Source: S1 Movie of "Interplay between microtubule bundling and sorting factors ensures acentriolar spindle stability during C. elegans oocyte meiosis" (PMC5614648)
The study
Worm oocytes build their meiotic spindle without centrioles. The authors deplete KLP-15 and KLP-16, two nearly identical minus-end-directed kinesin-14 motors, by feeding RNAi (one clone targets both), and ask what these motors do in meiosis.

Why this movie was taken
It compares live spindle assembly in a control (left; empty RNAi vector) and a klp-15/16(RNAi) oocyte (right), inside intact living worms. Green is GFP::tubulin (microtubules), red is mCherry::histone (chromosomes). Other nuclei in the worm are also labelled. Methods for two-colour movies: spinning disk confocal, 63x, typically 10 to 12 planes 1 µm apart every 20 to 45 s, shown as maximum projections. Each panel has its own clock, apparently min:s; both start at 00:00, but the last frame reads 12:55 on the left and 30:27 on the right, so do not assume equal times side by side. Brightness and background differ between panels. Scale bar 10 µm.

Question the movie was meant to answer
How do microtubules and chromosomes become arranged over time in the oocyte, and does this differ between control and klp-15/16(RNAi)?

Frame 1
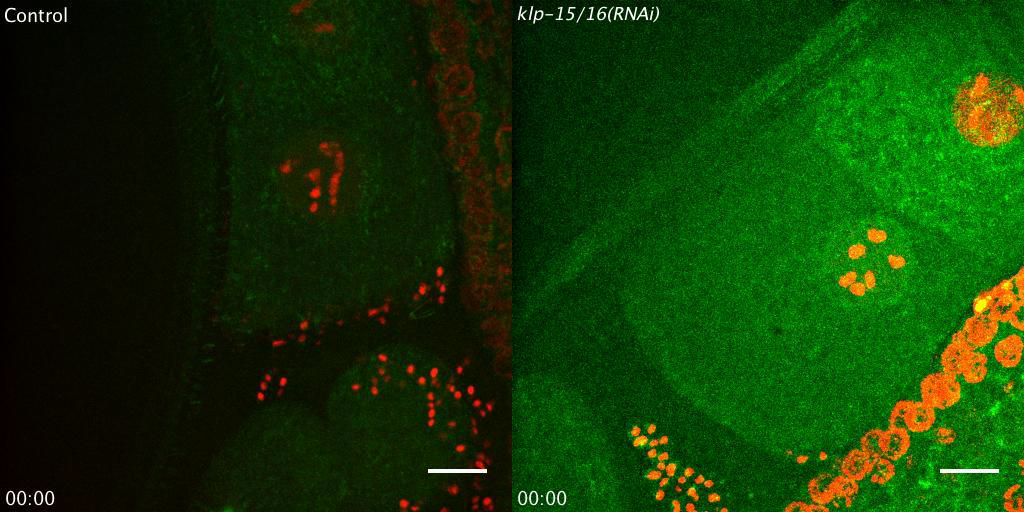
These are oocytes in the gonads of living worms, queued toward the spermatheca, where compact sperm nuclei cluster beside the oldest oocyte. The ring-like nuclei alongside are probably earlier germ cells in meiotic prophase. Each mature oocyte carries six bivalents, homologous pairs held together by crossovers. Sperm-derived signals normally trigger maturation: the nuclear envelope breaks down, and microtubules form around the chromosomes without centrioles. From other work, these microtubules first make a cage-like array, then are sorted into several poles that coalesce into two (PMC7328010). Kinesin-14 motors could contribute by crosslinking microtubules and sliding them or gathering their minus ends; the depletion tests whether KLP-15/16 are needed for this ordering.

Neither oocyte has a spindle yet. In the control, diffuse histone is about twice as bright around the bivalents as in the cytoplasm, while tubulin is hardly enriched there, so the nuclear envelope is probably still a barrier. Its bivalents are spread out, some in loose rows. In the klp-15/16(RNAi) oocyte, six compact bodies, consistent with a full set of bivalents, lie in a round area already richer in tubulin than the cytoplasm. This area keeps some diffuse histone but far less than the neighbouring oocyte's nucleus, so its envelope is probably becoming permeable, letting histone out and tubulin in. The tubulin there is hazy, probably mostly unpolymerised. The depletion has not visibly prevented the oocyte from reaching this stage with condensed, separate chromosomes.

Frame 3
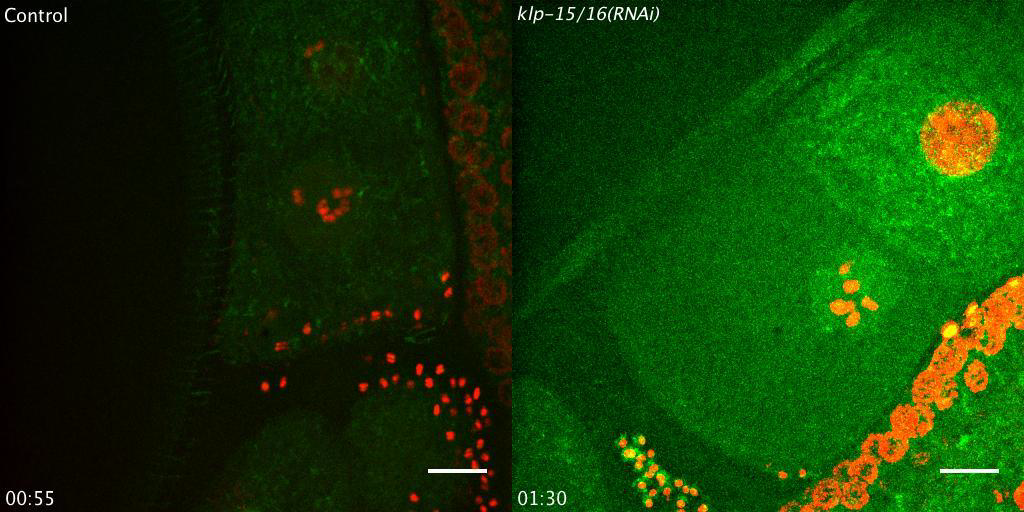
Both oocytes are opening their nuclei, and neither has visibly built a spindle. In the control, the diffuse histone around the bivalents fades over 55 s while tubulin there begins to rise above the cytoplasm, so its envelope is probably starting to leak. Its bivalents draw into a slightly tighter group with one set apart. The changing nuclear space could do this, or nascent microtubules could, although no fibres stand out around the chromosomes.

In the klp-15/16(RNAi) oocyte, envelope breakdown is ahead: the faint histone between the bivalents falls to a steady low by 00:45, the tubulin-rich area persists, and the neighbouring oocyte keeps its nuclear histone. The bivalents pass through two loose rows and then regroup more closely, so they remain mobile rather than held in a fixed array. Tubulin is still hazy there, so the motors' contribution cannot yet be judged.

The control shows more histone bodies than six bivalents should give, and several lie in touching pairs. These are probably single bivalents resolved into their two lobes, one per homolog.

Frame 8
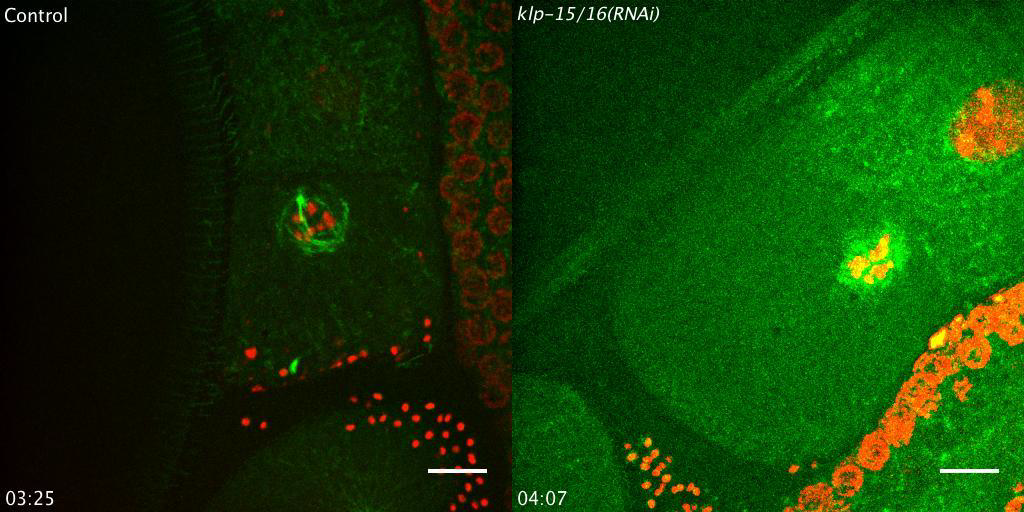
The control oocyte completes nuclear envelope breakdown and then starts its spindle by bundling microtubules into a cage. Nuclear histone reaches a steady low by 01:25, and tubulin fills the former nuclear space as haze until 02:25. Thirty seconds later, curved bundles enclose the bivalents, matching the cage stage known from other work (PMC7328010). The cage is about 9 µm across, against roughly 16 µm for the hazy area just before, so it encloses the bivalents well inside the former nuclear edge. A bright tuft sits on one side of it, and by 03:25 a thick bundle runs from the tuft among the bivalents. This may be an early focus, but no opposite one is evident.

The klp-15/16(RNAi) oocyte first makes a shell too. From 02:07 tubulin gathers in an uneven rim around its bivalents, and by 02:37 it forms a hollow shell also about 9 µm across, which fills in by 03:37 and becomes irregular by 04:07. The shell is broad and grainy, without the long bundles of the control. Microtubules are therefore probably forming in the right place without being gathered into bundles, as reported for klp-15/16 mutants (PMC7328010). Higher background could hide fine fibres, but this oocyte is not simply at an earlier stage, because it lost its nuclear histone before the control did.

The control bivalents spread out again after 00:55, before bundles appeared, so their earlier contraction was probably not sustained microtubule pulling.

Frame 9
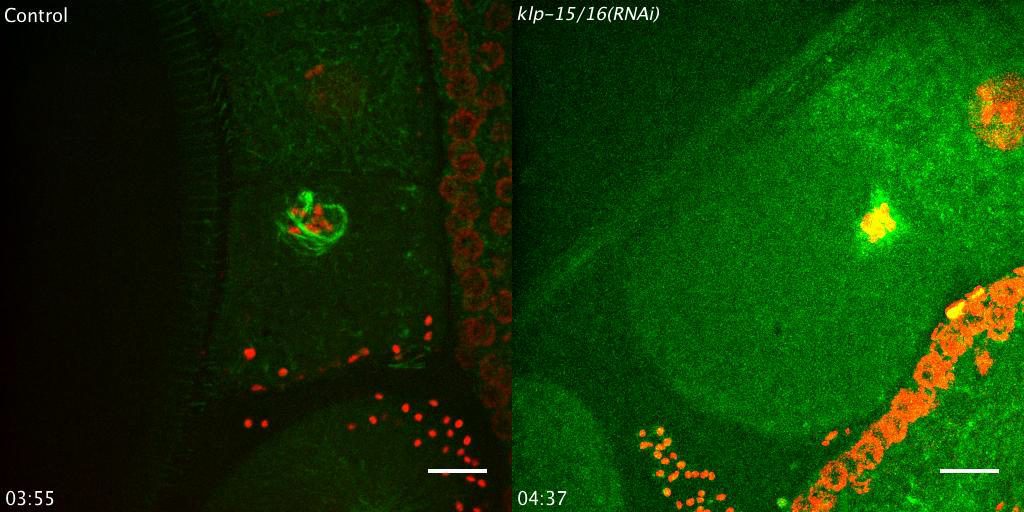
The control oocyte is reorganising its cage, gathering microtubules into fewer, longer bundles. Within 30 s the mesh around the bivalents gives way to thick curved strands that loop around them and cross among them. The bright tuft persists and now projects from one side of the cage, a possible early focus, but most strands are still bent around the chromosomes and do not converge on it or on a second site. Sorting has probably only begun.

The klp-15/16(RNAi) oocyte instead lets its shell fall inward. The distinguishable bivalents merge into one tight mass, and the tubulin shrinks around it, leaving short, uneven extensions but no discrete bundles. The shell therefore probably lacked the crosslinking needed to hold its shape. Some force is still acting on the array, perhaps from residual KLP-15/16 or other motors, although a change in viewing angle could add to the apparent packing. The extensions could be early poles, but nothing yet shows stable focusing.

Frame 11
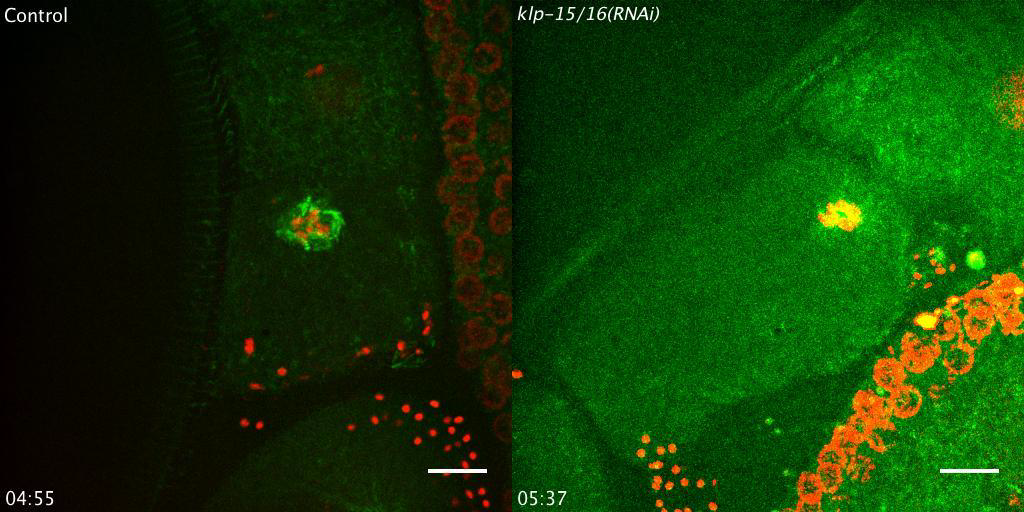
The control oocyte is still remodelling its cage. Long strands looping around the bivalents persist to 04:25, but by 04:55 shorter bundles crowd around them and several jut outward. The bright tuft on one side shrinks to one of these jutting bundles, so it has not become a lasting pole. Microtubules are probably being sorted from a curved shell into several small foci, the expected step before poles coalesce, although no focus yet dominates.

The klp-15/16(RNAi) oocyte loses the tubulin extensions around its chromosomes, so they were probably not stable early poles. Its bivalents open from a compact mass into a lobed ring with a small central gap. Tubulin remains close around them without discrete bundles. The mass may be loosening, or it may have turned to face us as the oocyte moved.

This oocyte also elongates toward the sperm cluster and draws away from its neighbour, with sperm nuclei now visible behind it. Sheath contraction is probably starting ovulation, suggesting that maturation continues despite the disordered microtubules; movement of the worm could contribute.

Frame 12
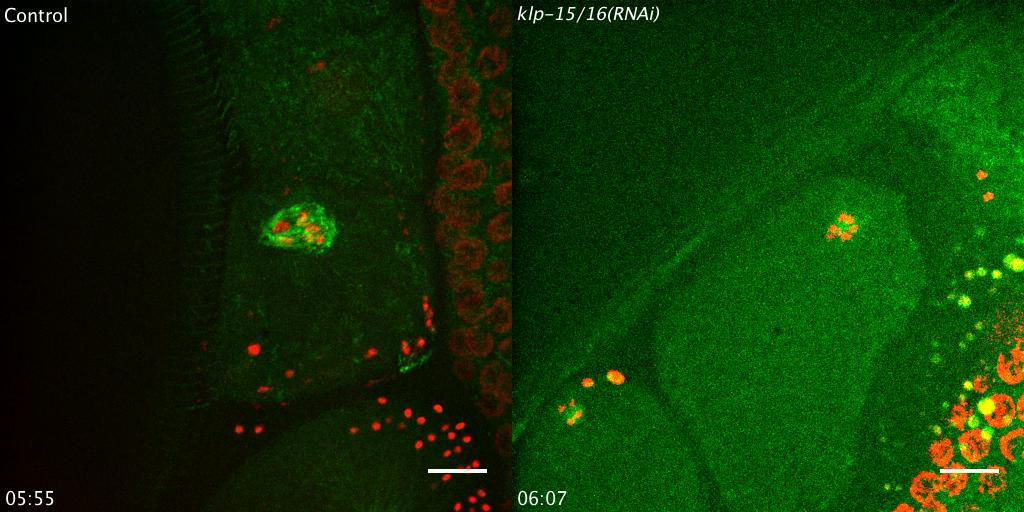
The control oocyte is consolidating its microtubules into a more compact, directional array. The jutting, irregular bundles seen at 04:55 have given way by 05:55 to a dense oval that encloses the bivalents and tapers toward one side, with individual bivalents visible inside. Microtubule sorting has probably begun to define a long axis, but a second pole is not distinct, so the array cannot yet be called bipolar.

The klp-15/16(RNAi) oocyte opens its lobed chromosome ring into a rosette of separable bodies, so the earlier tight mass was close packing rather than fusion of bivalents. Tubulin remains in the centre and sparsely around the bivalents, without long bundles or poles. Chromosomes can thus still be arranged without a visible bundled cage, though an end-on view could hide a spindle axis. The weaker tubulin overlap may partly reflect a focus shift.

This oocyte now has a rounded, free-looking outline and has separated further from its neighbour, consistent with ongoing ovulation; the whole field has also moved.

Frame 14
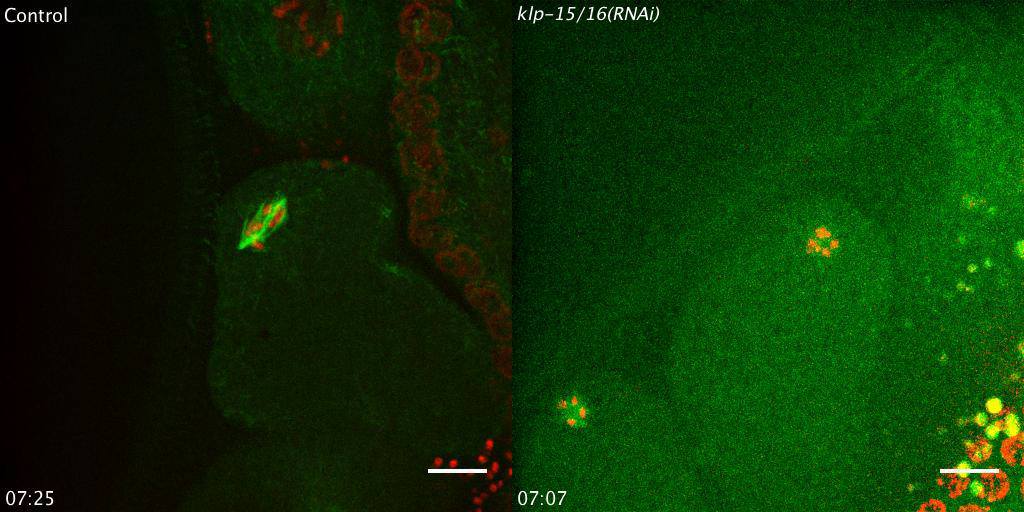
The control oocyte turns its tapered oval into a spindle with a clear long axis. By 06:25 its microtubules form many nearly parallel bundles with frayed, splayed ends. By 07:25 they have drawn into a narrow array that tapers at both ends, most sharply at one, so it is now close to bipolar. Sorting apparently aligned the microtubules before their ends were gathered. Most bivalents lie lengthwise among the bundles, though one protrudes near the sharper pole, so they are not yet on a tidy metaphase plate. The oocyte also rounds away from its neighbour and becomes indented, consistent with ovulation.

The klp-15/16(RNAi) oocyte keeps its rosette around a central gap, with weak tubulin and no long bundles or poles. A second cell nearby, probably an earlier-ovulated oocyte in meiosis, shows a similar ring with tubulin inside. Finding this in two cells makes a chance end-on view less likely, but does not exclude it; focus also worsens here.

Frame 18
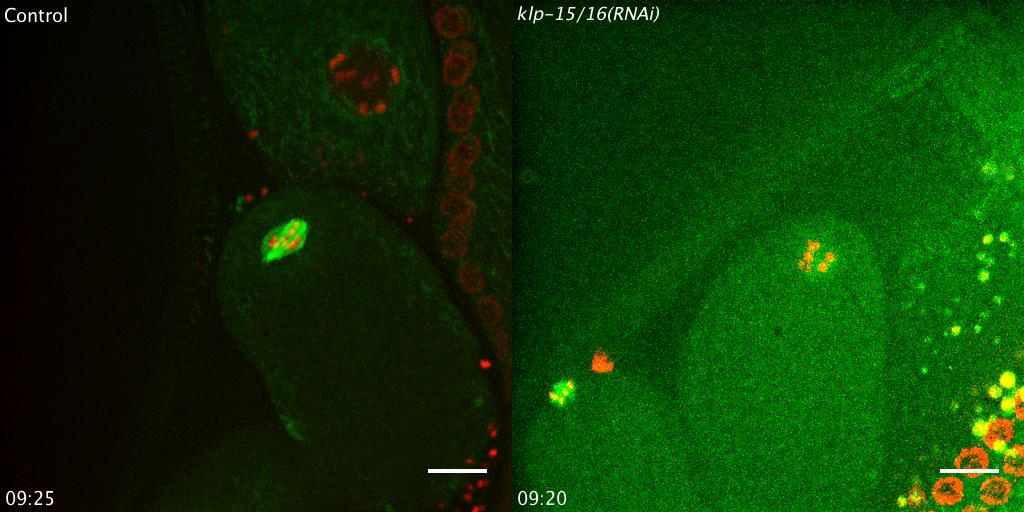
The control oocyte is still focusing its poles. By 07:55 the spindle keeps one sharp pole while the bundles at the other end splay apart, so my earlier "close to bipolar" was premature. Those bundles then draw together, and by 09:25 the spindle is dense, slightly shorter and broader, with one end still blunt. Crosslinking and minus-end gathering are probably winning over splaying. The protruding bivalents are taken inside, and most lie lengthwise along the bundles, without a tidy plate. The oocyte smooths into an elongated form, consistent with continuing ovulation, while its neighbour keeps nuclear histone and remains in prophase.

The klp-15/16(RNAi) oocyte holds its rosette until about 08:37, then loosens it into an irregular cluster by 09:20, with only hazy tubulin and no long bundles or poles. In the second cell, the ring becomes a compact, tubulin-rich cluster. It may be contracting or turning edge-on, so the rings are not fixed in appearance, and viewing angle matters.

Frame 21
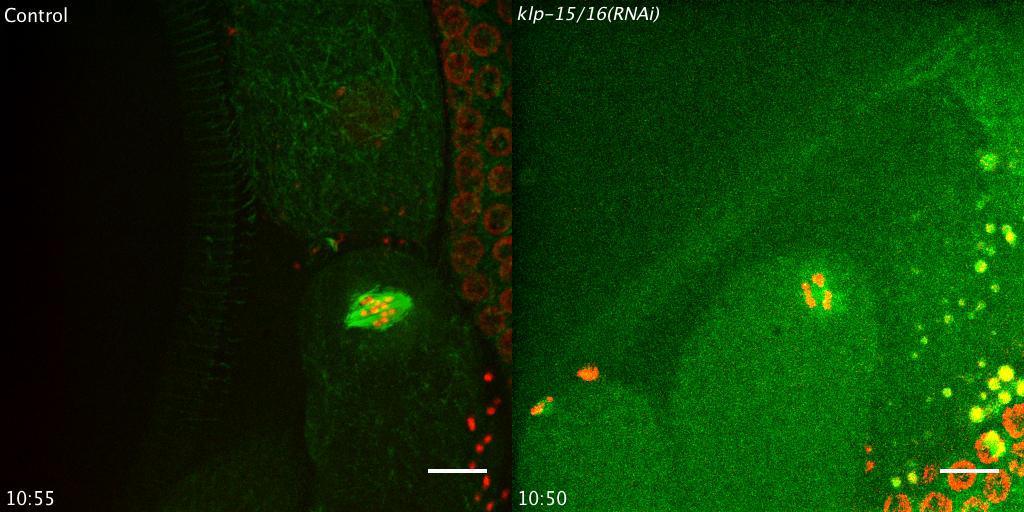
The control oocyte completes a recognisably bipolar spindle. The blunt array broadens further by 09:55, then lengthens and tapers at both ends by 10:55, although stray fibres still splay along its sides. The bivalents gather in the middle, leaving dense, chromosome-free microtubules toward each pole. Several appear as paired bodies along the spindle axis, probably the two halves of bivalents aligning as in metaphase, though no separation is evident. The spindle's turn largely follows the shifting oocyte. The neighbour's nucleus fades as cortical microtubules come into view, indicating a focus change rather than envelope breakdown.

The klp-15/16(RNAi) oocyte reopens its cluster into a partial ring at 09:50, then regroups it into a few elongated bodies in loose, side-by-side rows by 10:50. Tubulin remains hazy, so its bivalents move without visible bundles or poles. The second cell's cluster narrows and loses much of its tubulin signal, with histone toward both ends; it may be separating chromosomes or simply turning edge-on.

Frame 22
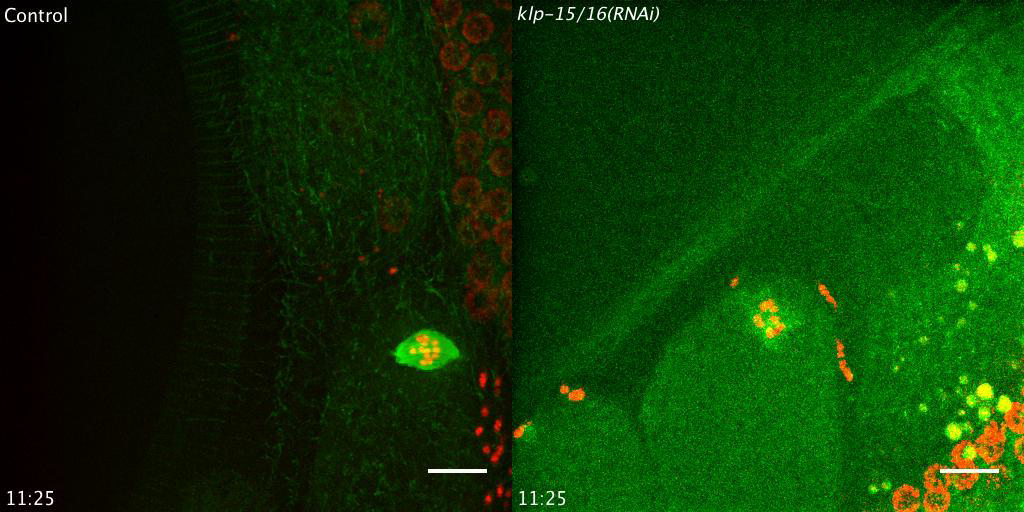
The control oocyte tightens its bipolar spindle within 30 s. The fibres that splayed along its sides at 10:55 have been drawn in, leaving a smooth, dense array that tapers to two poles, with only a small tuft at one. Crosslinking and minus-end focusing now probably outweigh splaying. The bivalents lie across the spindle's middle, several as paired bodies pointing toward opposite poles. This is close to metaphase alignment, though at least one sits off the plate, and no separation is evident.

The klp-15/16(RNAi) oocyte turns its loose rows back into a rosette with a small central gap. Tubulin is now clearer within and around it, but still as a diffuse cloud without bundles or poles. Microtubules probably persist there without being gathered, although a better focal plane could explain the stronger signal. Repeated changes between rows and rosette suggest turning or unstable arrangement rather than progress. The second cell's histone now lies mainly to one side of hazy tubulin, which does not support chromosome separation there.

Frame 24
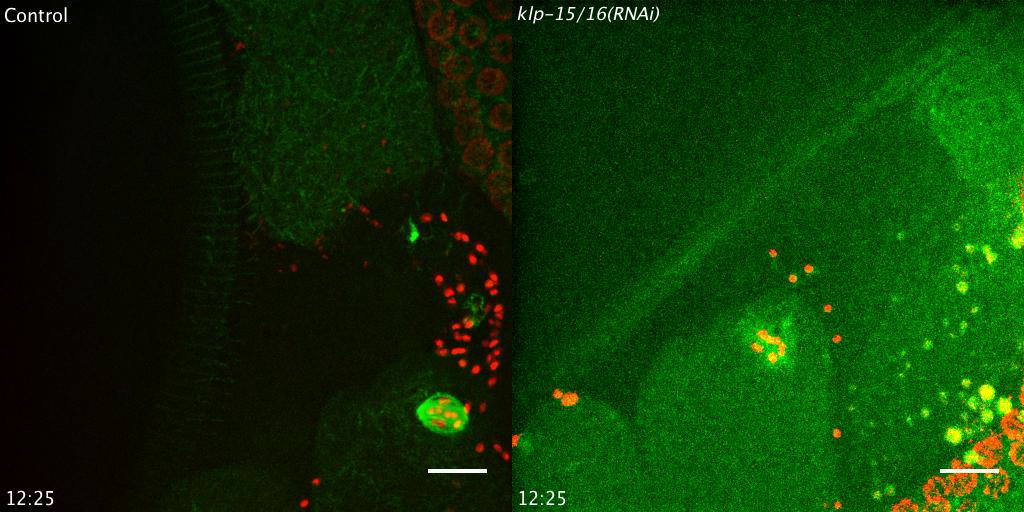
The control oocyte shortens its spindle while keeping it dense. Over one minute, the long, sharply tapered array becomes a diamond and then a broad oval with blunter poles, and its bundles spread apart around the bivalents. In other work, C. elegans meiotic spindles shorten before anaphase, so this may be the start of that step, but tilting as the oocyte moves could also foreshorten it. The bivalents space out across the spindle and remain mostly lengthwise, without clear separation. The oocyte has also slid away from its neighbour, leaving many sperm nuclei between them and its spindle near the trailing edge. Ovulation into the spermatheca is therefore well advanced, though fertilisation is not visible.

The klp-15/16(RNAi) oocyte again shifts its bivalents, from rosette to rows to an irregular, partly open cluster. Tubulin grows more conspicuous around them but stays a diffuse cloud, without clear bundles or poles. Microtubule accumulation therefore continues without visible ordering. Nearby sperm, previously lined up along the oocyte, disperse.

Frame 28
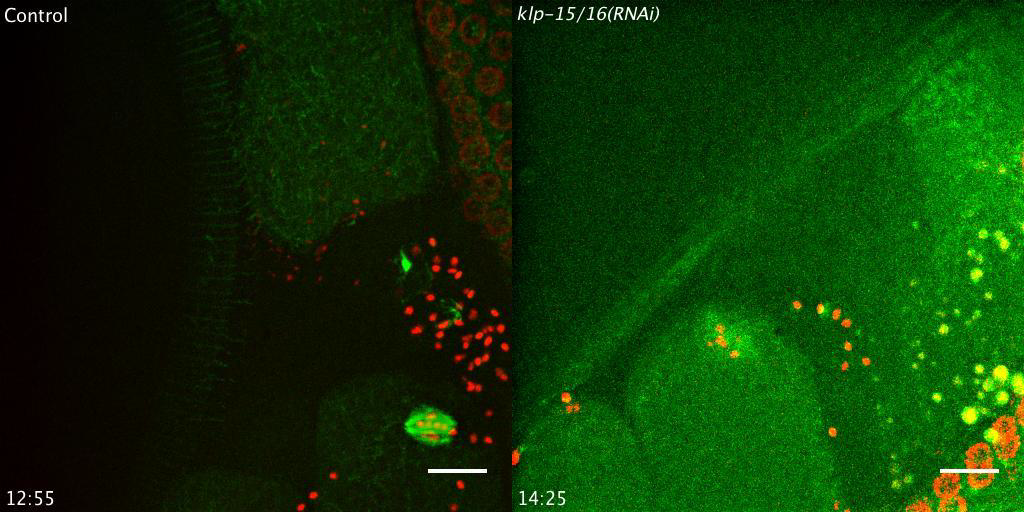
The control oocyte settles into a short, broad spindle. By 12:55, distinct bundles bow lengthwise between two blunt poles and the bivalents lie among them, still without clear separation. Because the bundles are now seen side-on and the array remains short, genuine shortening looks more likely than tilt alone. It could precede anaphase, but the control clock stays at 12:55, so its recording gives no outcome.

The klp-15/16(RNAi) oocyte still has microtubules that spread outward without being organised into a spindle. At 12:55 and 13:25 its tubulin cloud sends short, uneven projections past the bivalents, probably small, poorly crosslinked groups of microtubules, but these blur again without converging on poles. The bivalents bunch together by 13:55, largely to one side of the cloud. At 14:25 they appear as smaller, fainter, more spaced bodies beside diffuse tubulin. They may be loosening or starting to divide, but a focus shift could explain this, and no two separating sets are visible.

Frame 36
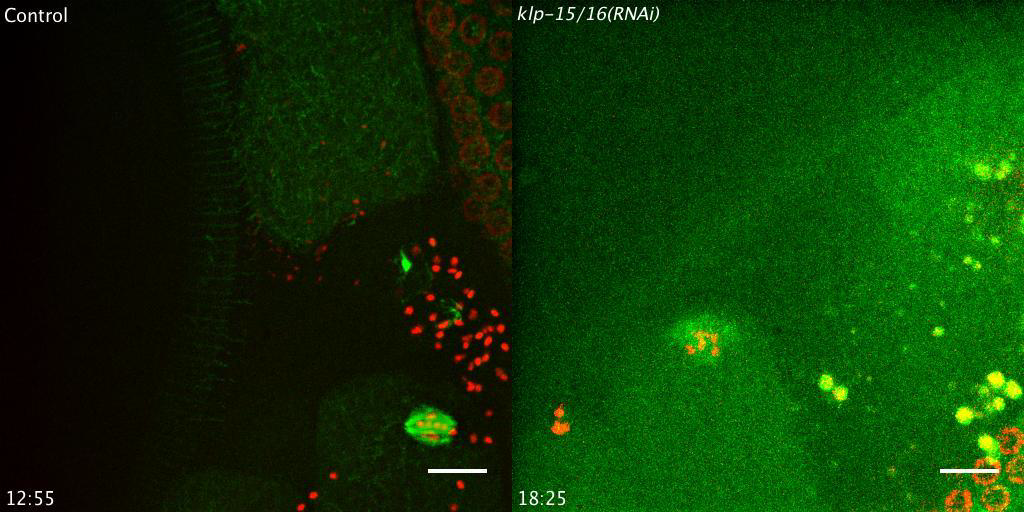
The klp-15/16(RNAi) oocyte holds its microtubules in a broad, unfocused cloud for four more minutes, still without poles or a clear long axis. The cloud stays at the oocyte's edge and forms a shallow dome about 12 µm wide over the chromosomes, so the array is probably near the cortex, where meiotic spindles normally lie. Microtubules therefore probably persist and stay near the chromosomes with KLP-15/16 depleted, but are not gathered into a spindle.

Its chromosomes keep rearranging inside the cloud: they appear as dim, spaced bodies by 16:25, form an open, roughly square ring at 16:55, then regroup toward its inner side by 18:25. The group stays about 6 µm wide throughout, so no two sets move apart. The sperm vanish because the focal plane changed after 14:25, so the smaller chromosomes noted then are weak evidence of division.

The second cell's own chromosomes have slipped to the edge of view and cannot be followed here. The two compact, tubulin-poor histone bodies still visible at its edge were beside its chromosome ring from the start. They are larger than sperm nuclei and could be polar bodies or other nuclei; their changing contact probably reflects turning. The control remains at 12:55.

